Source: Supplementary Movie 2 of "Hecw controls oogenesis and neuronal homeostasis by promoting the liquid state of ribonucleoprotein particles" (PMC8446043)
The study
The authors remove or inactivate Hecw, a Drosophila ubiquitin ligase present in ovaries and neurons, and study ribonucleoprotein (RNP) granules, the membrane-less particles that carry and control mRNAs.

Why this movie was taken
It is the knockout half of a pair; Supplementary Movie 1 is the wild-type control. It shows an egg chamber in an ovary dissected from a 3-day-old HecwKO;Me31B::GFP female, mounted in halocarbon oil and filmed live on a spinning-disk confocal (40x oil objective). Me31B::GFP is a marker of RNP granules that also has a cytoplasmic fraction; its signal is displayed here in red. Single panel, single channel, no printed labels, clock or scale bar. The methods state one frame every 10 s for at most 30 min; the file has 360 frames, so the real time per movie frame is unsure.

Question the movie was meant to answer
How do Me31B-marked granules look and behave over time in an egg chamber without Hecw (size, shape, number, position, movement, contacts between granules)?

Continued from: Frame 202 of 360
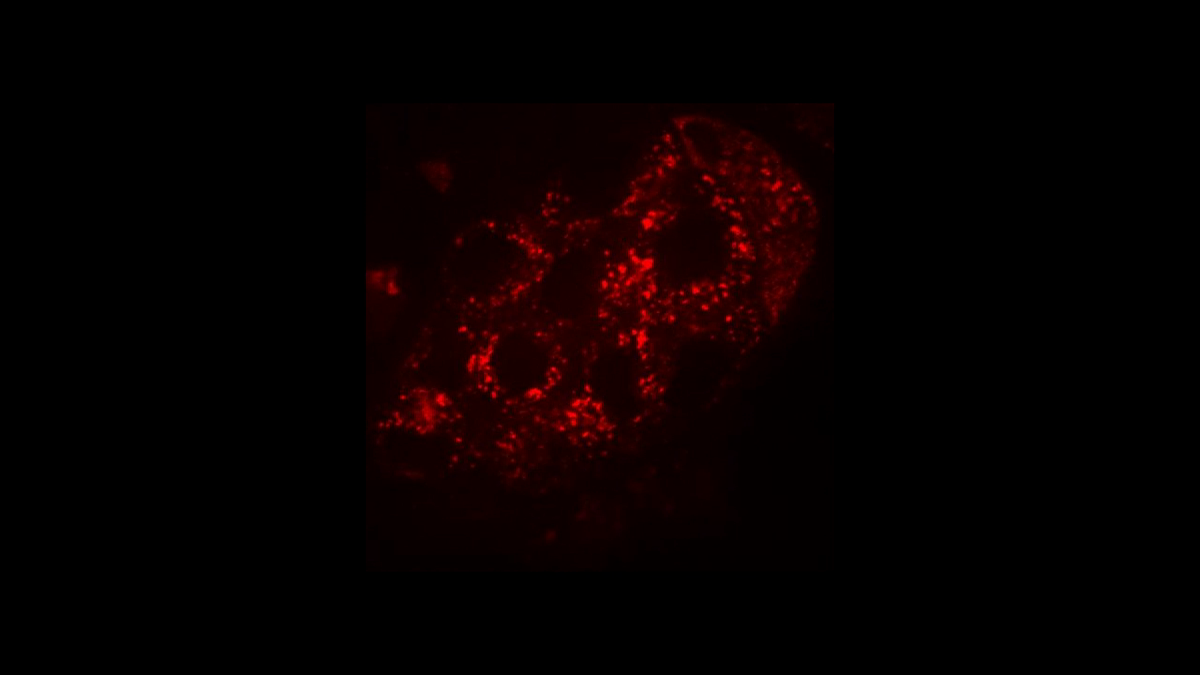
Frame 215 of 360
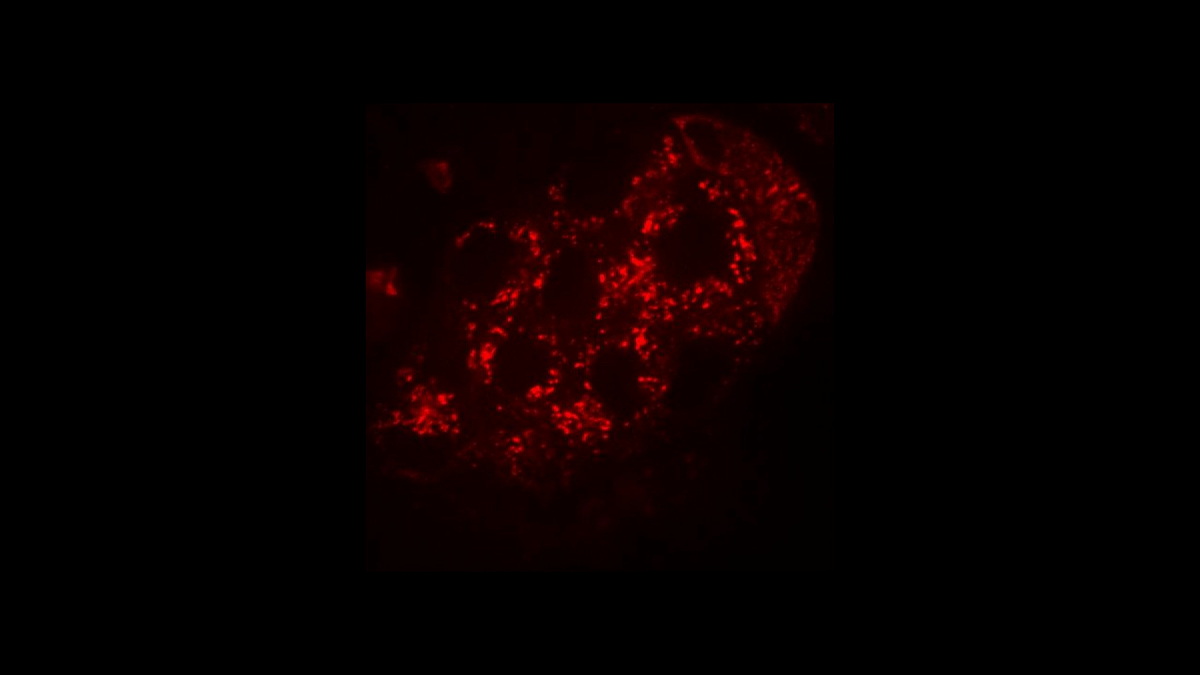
The nurse cells' Me31B granules regroup from perinuclear arcs into separate clumps and short rods. Around the most anterior large nucleus, a nearly continuous arc of small puncta breaks into discrete groups, one becoming a stack of short, parallel rods. Beside its neighbour, the crescent contracts into a bright, compact body with a few granules trailing, so the perinuclear gathering I described was transient and only partial. The clump farther along that nucleus still persists.

Late in the interval, scattered puncta beside the lateral nucleus line up as a rod pointing away from its edge, while an oblique rod within the large patch lasts throughout. Because rods point different ways in different cells, whole-chamber drift is a poor explanation; local flow or alignment along cytoskeletal tracks is likelier, with adhesion holding granules in rows. Some could be single elongated granules.

The oocyte's puncta near its posterior cortex also look more streak-like, probably through local flow, but no granules are seen entering from nurse cells.

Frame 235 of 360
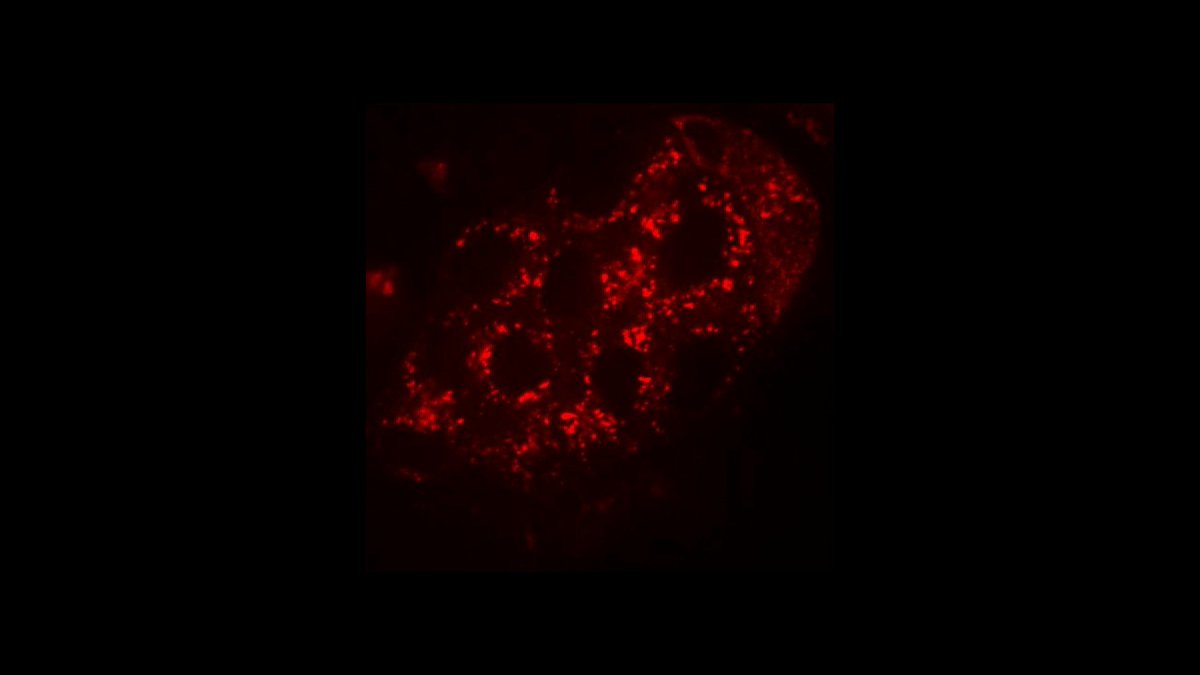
The nurse cells again rearrange their Me31B granules faster than they consolidate them. The oblique rod in the large patch anterior to the posterior nucleus thins into a faint, curved line, leaving separate, rounder bodies around a dim core. That favours granules aligned temporarily, perhaps along a cytoskeletal track, over one stiff elongated granule, although tilting out of focus could also dim it.

Meanwhile, the elongated cluster between that patch and the lateral nucleus opens by mid-interval into a lobed loop around small marker-poor gaps, and keeps this form. Granules may be packed around an organelle or ring canal, or linked in a loose network; a relaxed droplet would not be expected to hold such a shape. Along the adjacent edge of the posterior nucleus, a broad scatter narrows into a beaded string ending in a compact clump, whose internal boundaries are unresolved.

The oocyte's cortical streaks give way to rounder puncta, so their alignment was transient. No granules visibly enter from nurse cells.

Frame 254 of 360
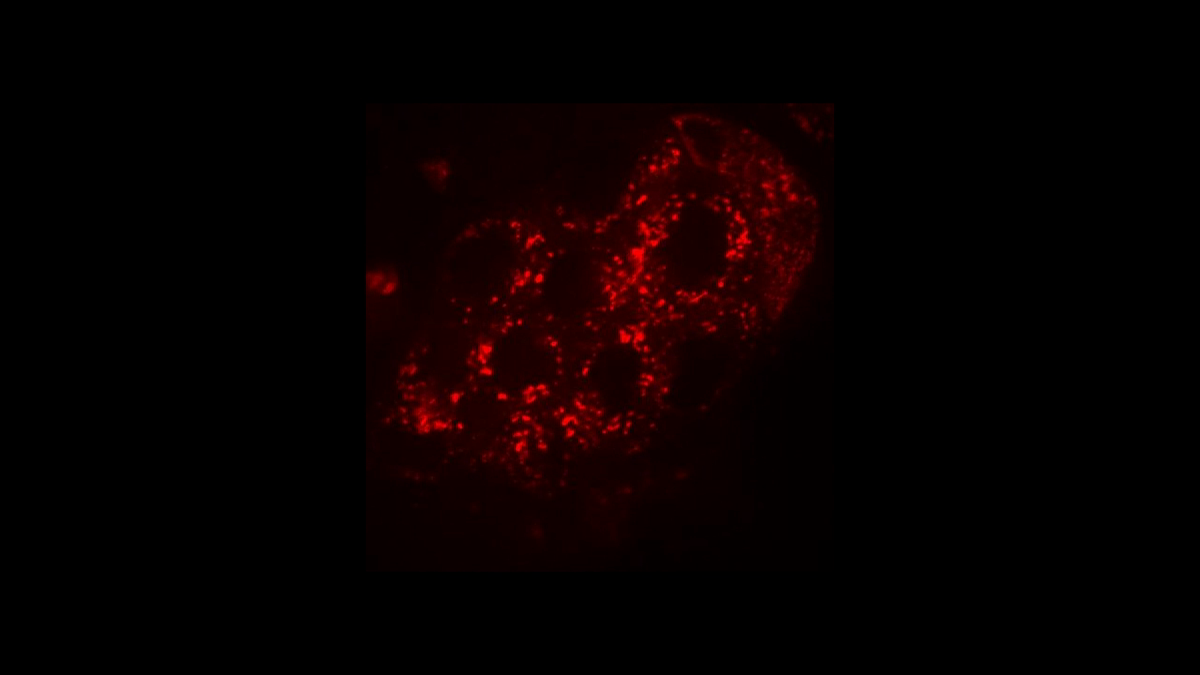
The nurse cells keep moving Me31B granules through temporary assemblies. In the large patch anterior to the posterior nucleus, an oblique strand re-forms by mid-interval below the bright granule at its top and lasts to the end. Its return after the earlier rod faded could mark a persistent local guide, such as a cytoskeletal track or the cell border, though two appearances do not exclude chance alignment.

The loop beside the lateral nucleus gradually loses its gaps and becomes two blunt, abutting bodies. Packing, slow coalescence or a changed optical slice could do this; a lasting cleft between them argues against one relaxed droplet, and the closure weakens my idea of a fixed organelle or ring canal at its centre.

Along the posterior nucleus, the compact clump ending the beaded string is lost late, while the string shortens into a kinked row; dispersal, movement along the nucleus or loss from focus remain possible. The oocyte's puncta rearrange without visible influx.

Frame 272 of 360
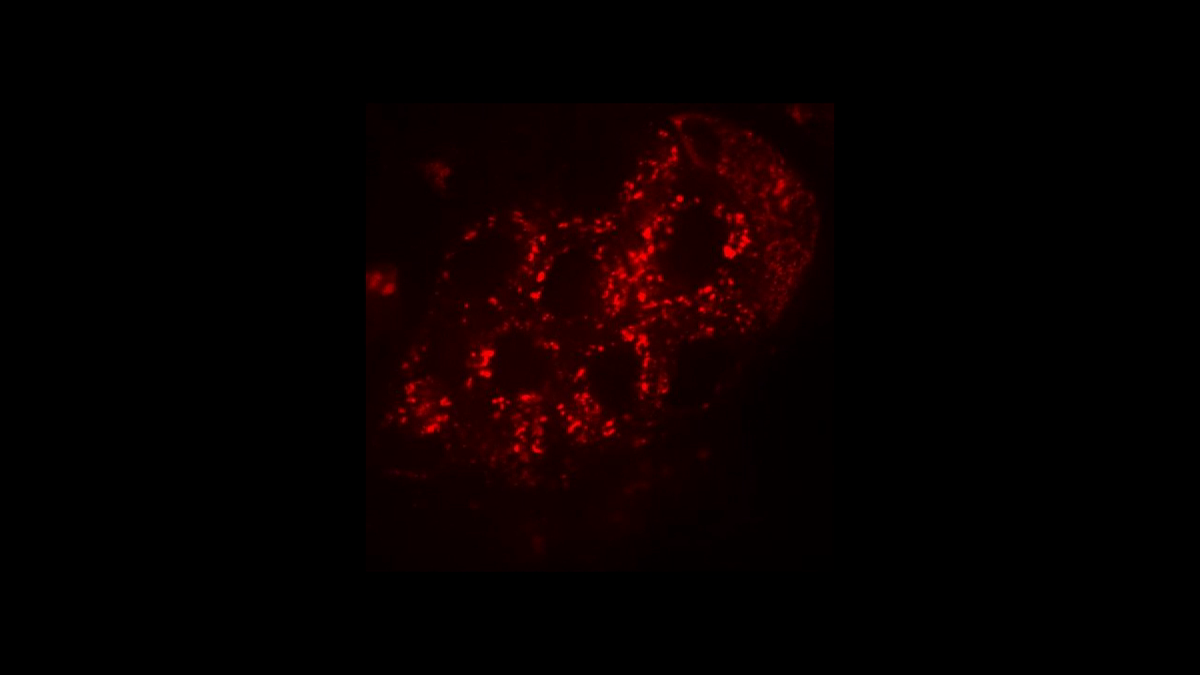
The nurse cells pull some Me31B assemblies apart while packing others, so contacts remain reversible late in the movie. The two blunt bodies beside the lateral nucleus separate by the first third of the interval and extend into a hooked chain along its edge. This rules against their having fully merged when the loop closed; I now favour packed granules that flow or motors can draw out. Between two anterior nuclei, oblique groups gradually become a beaded column. The narrow cytoplasm there, or cytoskeletal tracks, may guide this alignment.

On the oocyte-facing edge of the posterior nucleus, a bright body appears early and persists at the end of a curved granule row; local packing or movement into focus could produce it. The long-lived clump beside one anterior nucleus barely changes while its neighbours rearrange, suggesting local tethering or stronger cohesion, though not necessarily a solid state. The oocyte's puncta and mesh reorganise without visible nurse-cell delivery.

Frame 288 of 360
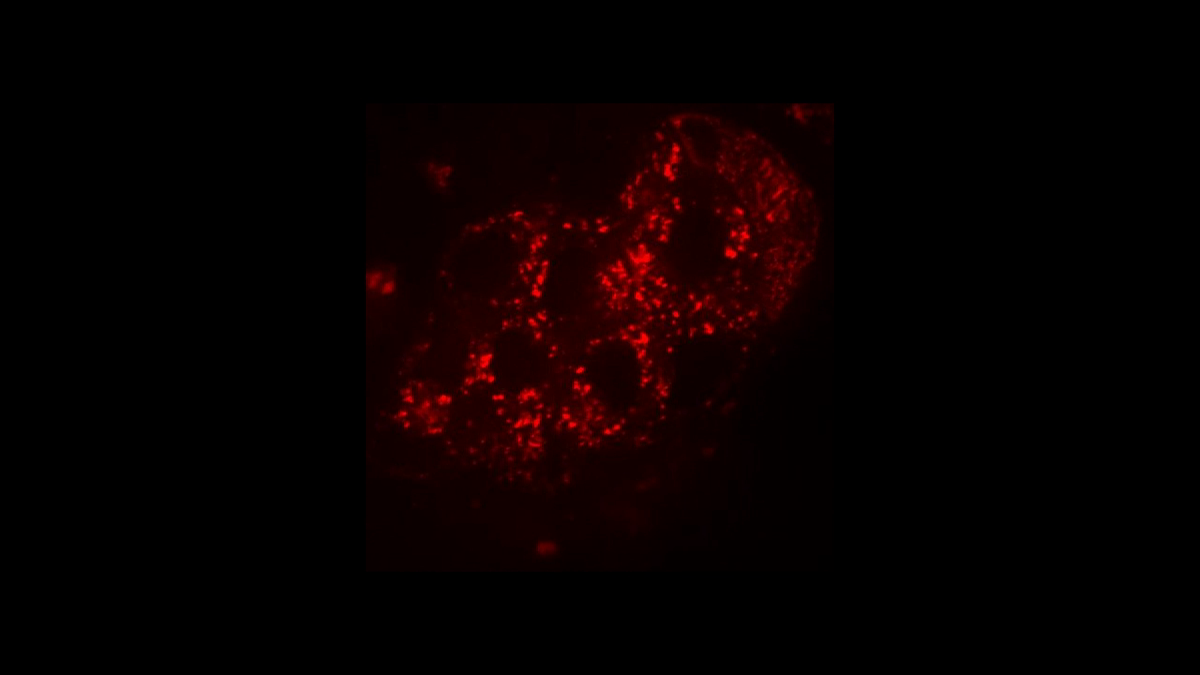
The nurse cells again break up aligned Me31B granules while packing others nearby. Thin oblique strands in the cytoplasm between the posterior and lateral nuclei last only into the first part of the interval, then give way to scattered, rounder puncta. Such rapid loss of order fits brief alignment by shear flow or cytoskeletal tracks better than stiff, fused filaments, though the strands may partly have left focus. The hooked chain beside the lateral nucleus also shortens into a clump with a beaded tail.

At the top of the large patch, by contrast, granules pack into a broad, lobed mass that persists. Tight cohesion or slow coalescence is possible, but it does not round up.

In the oocyte, oblique streaks reappear near the posterior cortex and become clearer late. Their return suggests recurring local flow or an ordered cytoskeleton there; granules moving during the exposure could also look elongated. No entry from nurse cells is visible.

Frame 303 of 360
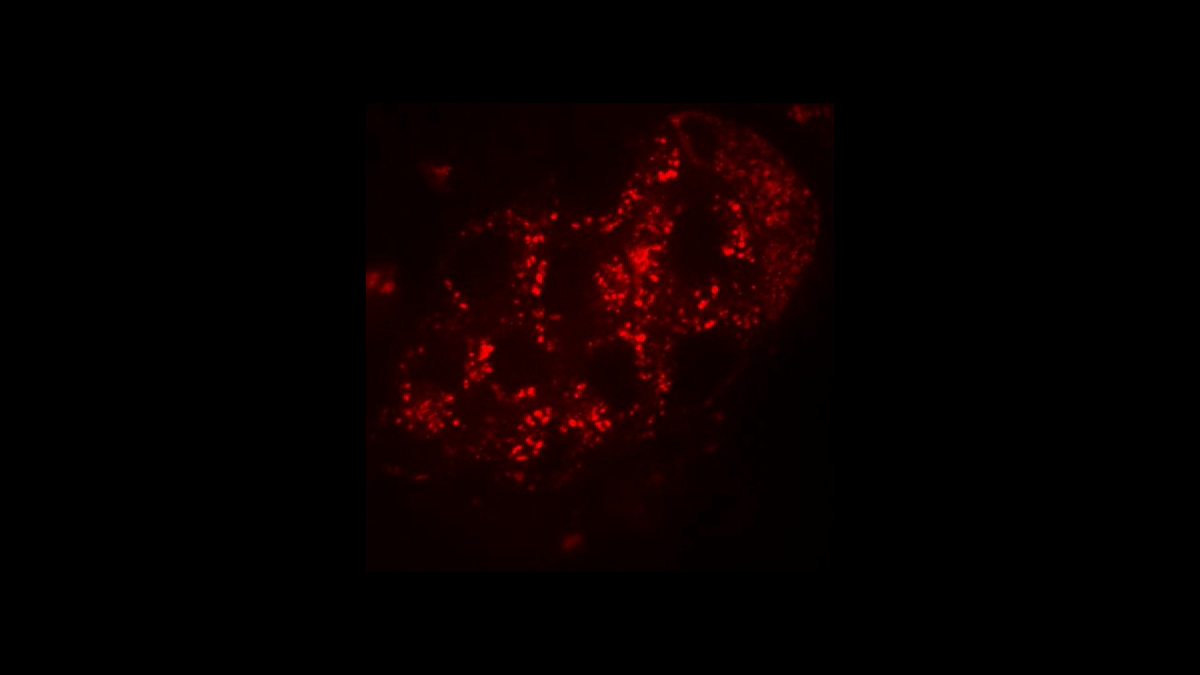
The nurse cells keep their most cohesive Me31B assemblies while rearranging the looser ones. The long-lived clump beside one anterior nucleus and the paired bodies in the column between two others hold their places, but below that column a scattered group narrows by mid-interval into a single file that lasts. This strengthens the idea that narrow cytoplasm or cytoskeletal tracks guide alignment. A short row also appears along the most anterior large nucleus from mid-interval; movement along its edge or entry into focus could explain it.

In the large patch, the lobed mass at the top stays irregular, while a dim cleft increasingly separates it and the granules below it from the looser group alongside. The cleft may be a cell border, so the patch could again combine two cells' granules.

The oocyte's oblique streaks persist for much of the interval, then give way to rounder puncta, again favouring intermittent alignment over lasting filaments. No granules visibly enter from nurse cells.

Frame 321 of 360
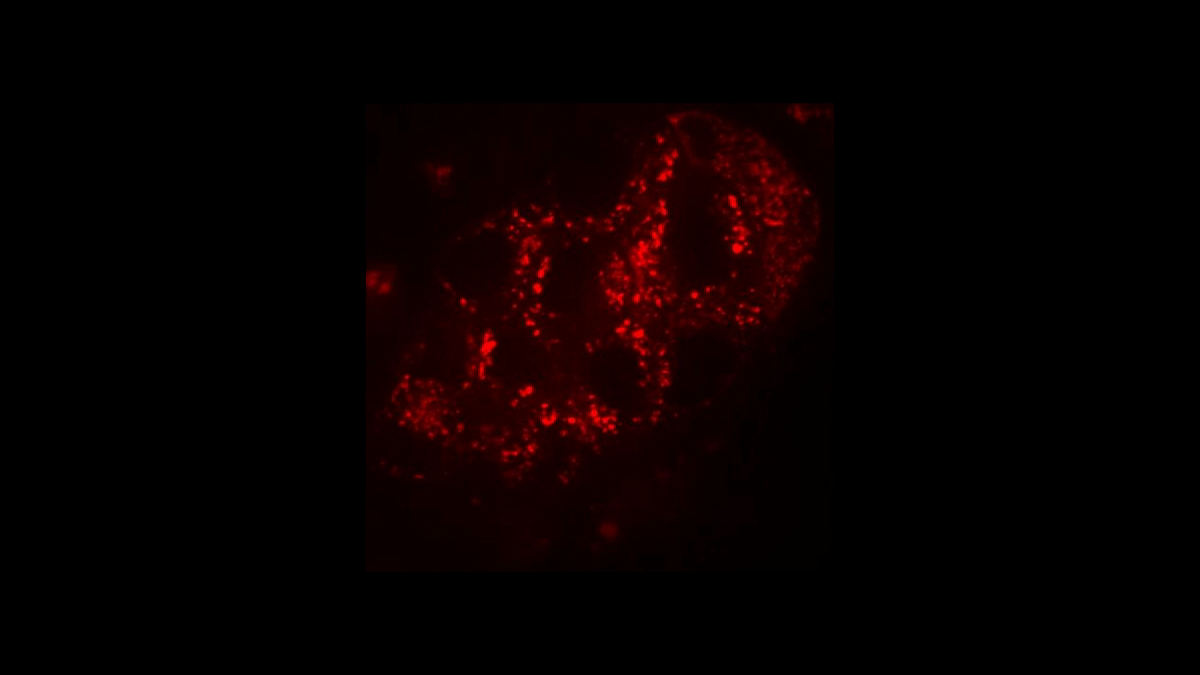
The nurse cells redistribute Me31B granules locally while their average size holds at the coarse level already reached. In the cytoplasm between the posterior and lateral nuclei, several large bodies spread into a loose ring by mid-interval, then give way to mostly smaller, dimmer puncta. Clusters may have come apart, but the large bodies could also have moved out of the optical section, so dissolution cannot be claimed.

Along the anterior edge of the posterior nucleus, the opposite happens: scattered granules draw into a bright beaded chain from mid-interval onward. Flow or motors probably press them against the nuclear surface, with adhesion holding the row. The cleft in the adjoining large patch persists while granules on both sides rearrange, strengthening the case for a cell border there. The long-lived clump beside an anterior nucleus stays but narrows and extends along the nuclear edge, so it is cohesive yet deformable.

In the oocyte, short streaks return among the puncta, consistent with recurring local flow, with no visible entry from nurse cells.

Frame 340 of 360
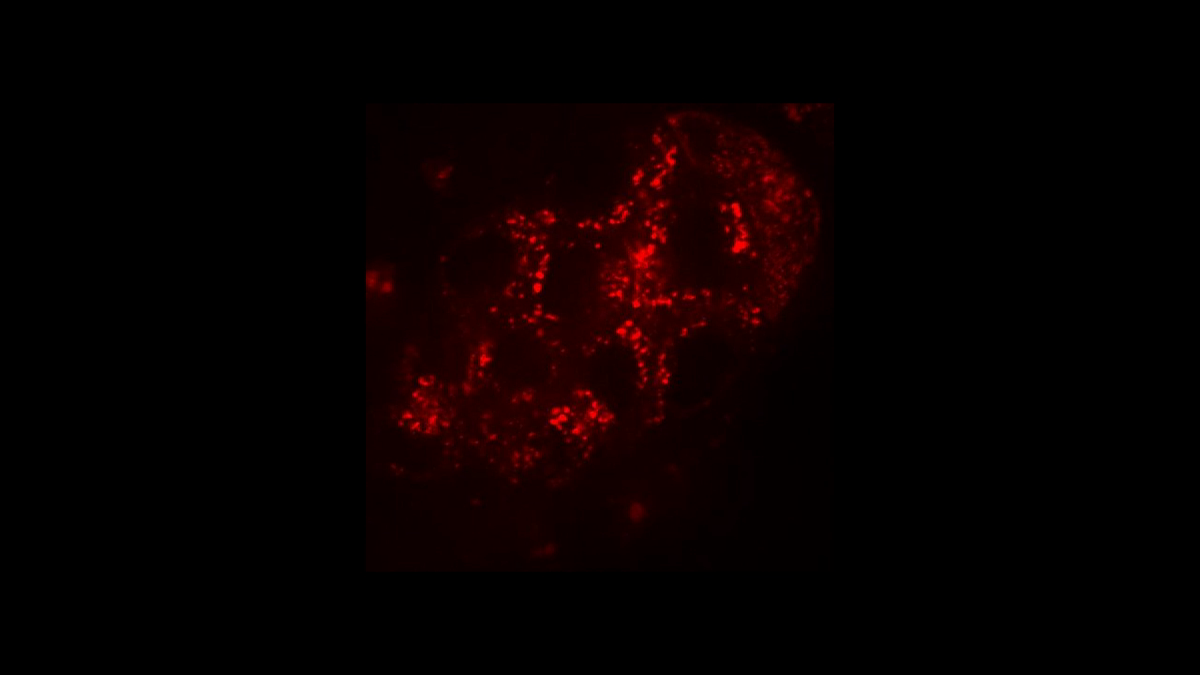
The nurse cells seem to lose their most durable Me31B assembly, although this may be a focus effect. The long-lived clump beside an anterior nucleus stays compact for the first two-thirds of the interval, then dims by about a quarter and shows several smaller bodies. A nearby small clump on the same nucleus also fades, while the most anterior patch and the large patch stay bright, so local tilt out of the optical section explains this at least as well as loosening. The paired bodies in the neighbouring column persist.

Elsewhere granules pack together: those on the posterior nucleus's oocyte-facing edge form a lobed chain early and keep it, while others line up in a short bar along its lateral edge in the second half. The most anterior patch also exchanges fine puncta for larger, crowded bodies, with no merger resolved.

In the large patch, thin straight Me31B lines flank the cleft below the irregular upper mass, strengthening the case for a cell border; aligned cytoskeleton could also produce them. The oocyte's streaks again give way to puncta, without visible influx.

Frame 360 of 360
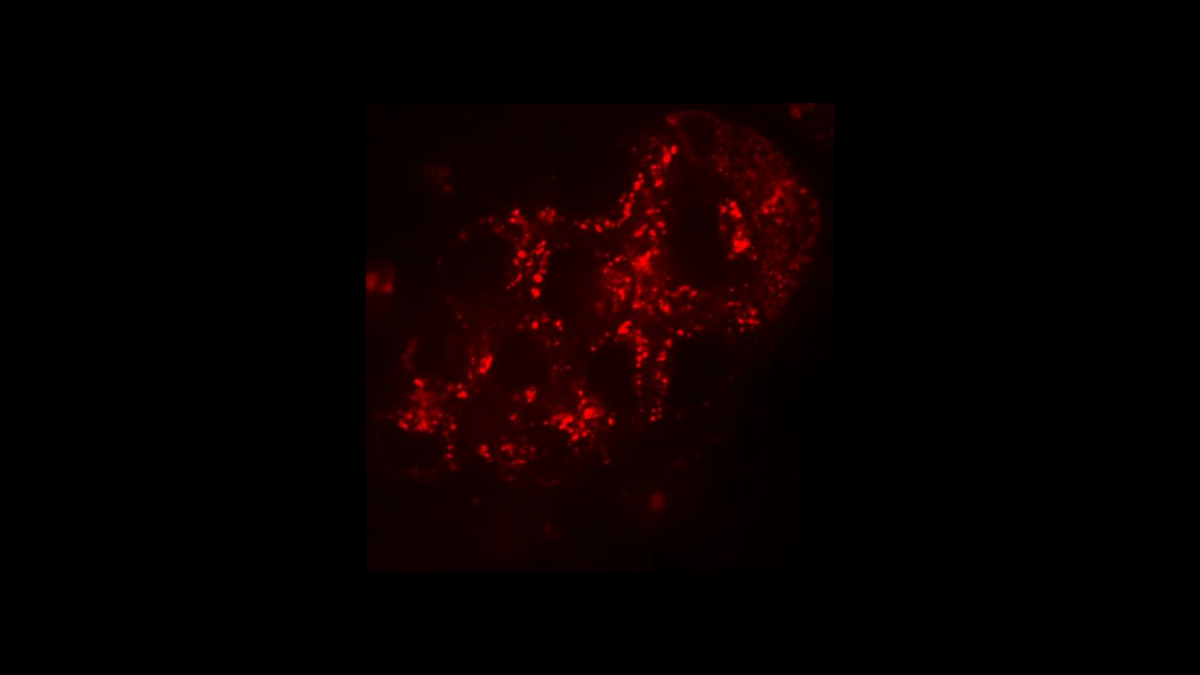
The nurse cells end the movie still exchanging one Me31B arrangement for another. The clump beside an anterior nucleus is dimmest early in the interval, then is bright and compact again in the second half, and the small clump on the same nucleus returns with it; their joint recovery favours a focus shift over true loosening.

Other contacts do loosen: the short bar on the posterior nucleus's lateral edge breaks into a bent group by mid-interval, and the lobed chain on its oocyte-facing edge splits late. Nearby, two rounded bodies draw into one oblique, notched mass that persists, more like abutting granules than a relaxed droplet. The paired bodies in the anterior column also remain distinct despite long proximity.

Overall, local contacts come and go, yet the nurse cells coarsen: since the start, resolvable granules have fallen by about a third and the average body has grown by about 40% in area, most of it by about frame 270. Contrast has risen too, so blur alone does not explain this. Packing and slow coalescence both fit. The oocyte's puncta still rearrange, with no visible delivery.

